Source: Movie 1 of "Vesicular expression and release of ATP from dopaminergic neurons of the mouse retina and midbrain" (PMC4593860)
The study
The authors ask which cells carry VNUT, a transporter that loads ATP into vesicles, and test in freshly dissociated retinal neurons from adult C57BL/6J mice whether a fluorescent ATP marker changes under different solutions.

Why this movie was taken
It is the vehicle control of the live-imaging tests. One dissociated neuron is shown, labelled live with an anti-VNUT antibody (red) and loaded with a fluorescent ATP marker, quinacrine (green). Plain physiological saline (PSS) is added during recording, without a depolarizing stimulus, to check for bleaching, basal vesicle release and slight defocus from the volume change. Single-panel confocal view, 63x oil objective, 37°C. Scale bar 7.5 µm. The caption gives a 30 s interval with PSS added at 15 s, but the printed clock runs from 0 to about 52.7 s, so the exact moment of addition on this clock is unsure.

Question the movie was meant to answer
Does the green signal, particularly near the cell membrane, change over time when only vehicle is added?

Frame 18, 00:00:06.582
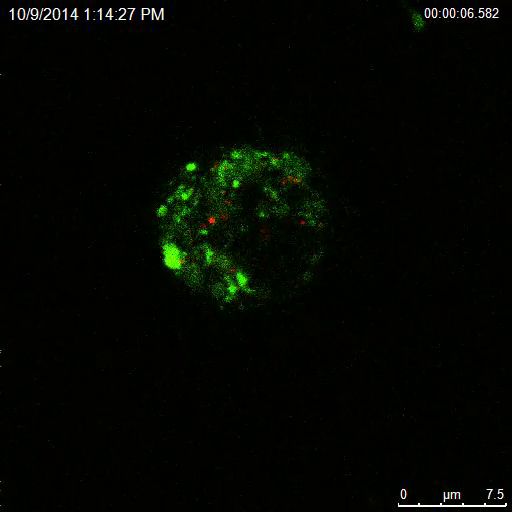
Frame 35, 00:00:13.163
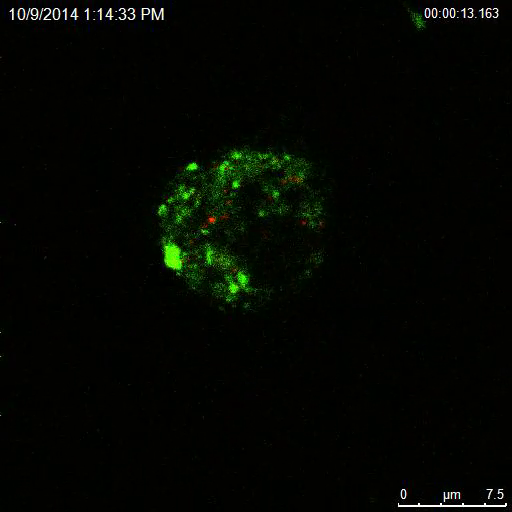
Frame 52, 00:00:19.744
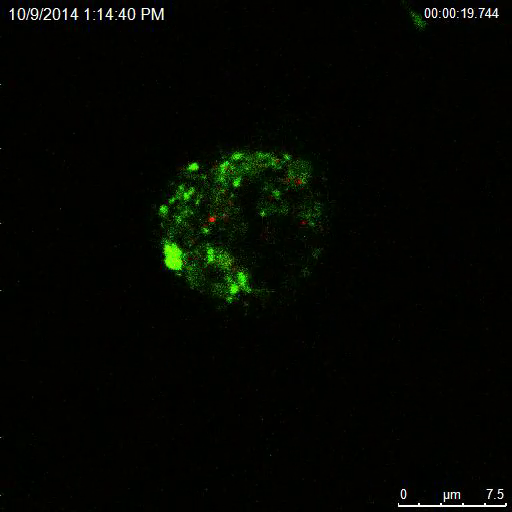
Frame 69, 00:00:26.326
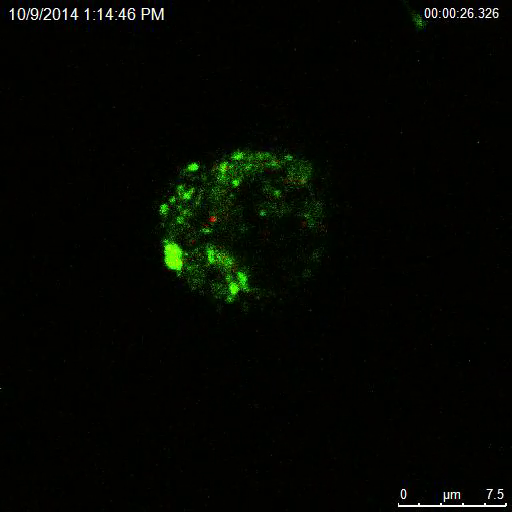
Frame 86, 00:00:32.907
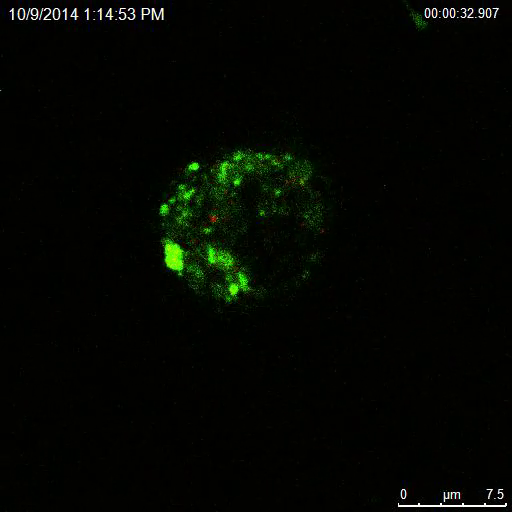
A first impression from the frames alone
The control shows no mechanical or focus signature of saline addition. Seen: no frame shows a jump in position, focus or signal; drift and slow trends pass through the nominal 15 s unchanged. The printed wall-clock also spans about 53 s, so the printed time base is internally consistent although the caption states 30 s. The summary reports that the first depolarization movie changes appearance within one frame. Inference: either this addition was unusually gentle, it occurred at another time, or it did not disturb this cell. The control therefore excludes strong quinacrine bleaching here, but it does not test the abrupt disturbance that accompanies dye loss in the stimulated movie.

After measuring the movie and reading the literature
Saline control lacks the jump seen with potassium
When plain saline was added to this one retinal neuron the picture did not jump, whereas in both available high-potassium movies the cell and separate bodies beside it changed within one frame, so this control cell does not rule out movement or refocusing as part of the reported dye loss.

No z-stack, flow tracer or second vehicle movie exists, so what moved, and why, cannot be tested. What can be seen is as follows.

A vehicle control should put the cell through everything except the stimulus. The first reader saw no sign of fluid arriving in this one. That is right for abrupt change: over 53 s the neuron slides smoothly by about 0.3 µm. In the window Figure 6 labels before and after saline (14.7-18.2 s), green changes by about 1%, the outer micrometre by at most 1.5%, and none of 63-75 green or 66-72 red spots disappears at the three times tested. A 5% rim loss or half-pixel shift would show; a very slight defocus would not.

The claim that slow trends are unchanged fails. Green turns from falling to rising at about 15.1 s. Red is equivocal, and chance remains possible.

Both potassium movies differ. In Movie 2, one frame removes 16 of 33 red and 13 of 50 green spots, and all five separate bodies change together, three brighter and two dimmer. In Movie 3, 22 of 49 red and 14 of 44 green spots vanish while 8 of each colour appear, and the single neighbouring body brightens by more than half. Release of a green dye predicts neither red loss nor changes in neighbours; movement through the focal plane can. The cadmium movie, like vehicle, has no jump, only a recovering two-colour dip. So abrupt disturbance occurs in two of two potassium and none of two control recordings.

Several measurements limit this. In Movie 2 green spots are lost far more often than gained (13 against 1) and do not return, as real release would also give. In Movie 3 rim green falls only 3% at the step, and its rim puncta had mostly faded earlier. Its neighbour moves sideways independently of the cell, so this was not a simple rigid focus shift. Four movies could sort this way by chance.

The paper reports flat saline traces and cites slight defocus, but I found no measure of disturbance in it. Its averaged saline trace has brief excursions, so other vehicle cells may have been disturbed. Bulk ATP release is independent evidence for its conclusion.

Focus shift in quinacrine imaging is known; an earlier study checked it with z-stacks and found the loss real. What remains new is narrow: this vehicle cell argues against strong bleaching, but does not match the disturbance in the two potassium movies.

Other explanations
(a) PSS never reached this cell during the file, or at another time: ~15%. For: no jump in 53 s. Against: figure labels and the green slope change at 15.1 s, which may be chance. No tracer. 
(b) Real K+-evoked release plus simultaneous movement: ~30% that release explains most of the green loss. For: Fig. 6N luciferase, cadmium block in n=10 cells, 13 green spots lost against 1 gained in Movie 2, no lasting return. Against: 16 of 33 red spots lost in the same frame and 5 of 5 separate bodies change. 
(c) Osmotic swelling: the printed K+ solution (27 NaCl + 55 KCl mM, against 137 + 2.5 in PSS) is hypotonic unless balanced by something unlisted. ~10% as main cause: 0.39 s is very fast (inference) and the cadmium movie, nominally given the same solution, has no jump. 
(d) Bleaching: strong whole-cell green bleaching is excluded in Movie 1 (108% at end), but refocusing could mask a little, and rim green ends at 93%. 
(e) Chance: additions disturb cells variably and four movies happened to sort 2 with/2 without. Cannot be excluded with n=4.

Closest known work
Nearest: PMC3444318 (opened). Same dye and same concern: it tested whether quinacrine puncta loss was movement out of the focal plane and then used z-stacks to avoid 'artifacts related to a shift of focus over time'. Differs: slices, slow loss over 400 s, and there z-stack and time series agreed, i.e. loss was judged real; that outcome speaks against assuming an artefact. Left as new: only that these four movies show an abrupt disturbance in 2 of 2 K+ and 0 of 2 control recordings. 
PMC5610203 (opened): medium displacement causes real ATP release; a biological, not optical, warning. PMC5744399 (opened): K+ reduces quinacrine in cerebellar granule neurons; its vesicle imaging used continuous perfusion and valves; supports real K+ release in another neuron. PMC6533569 (opened): review repeating the source claim; no focus concern in passages read. PMC4593860: the source (opened).

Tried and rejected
Duplicate frames: none in any movie. Lateral jump hidden in drift: none. Hidden rim loss at addition in Movie 1: at most 1.5%. Movie 1 top-right body as focus sentinel: +0.7% at frame 41, -1.6% at 45, +8.6% at 49 with robust SD 5.4%, too weak and under the clock text to use. Movie 4 bodies: small and noisy, inconclusive. Red slope break as proof of arrival: smooth decay fits as well. My earlier statement that new green spots replace lost ones in both K+ movies: withdrawn for Movie 2 (1 new, 13 lost). 'Dye loss and displacement coincide perfectly': withdrawn, because Movie 3 has little net green loss at its step. Literature searches gave no published critique of this paper.

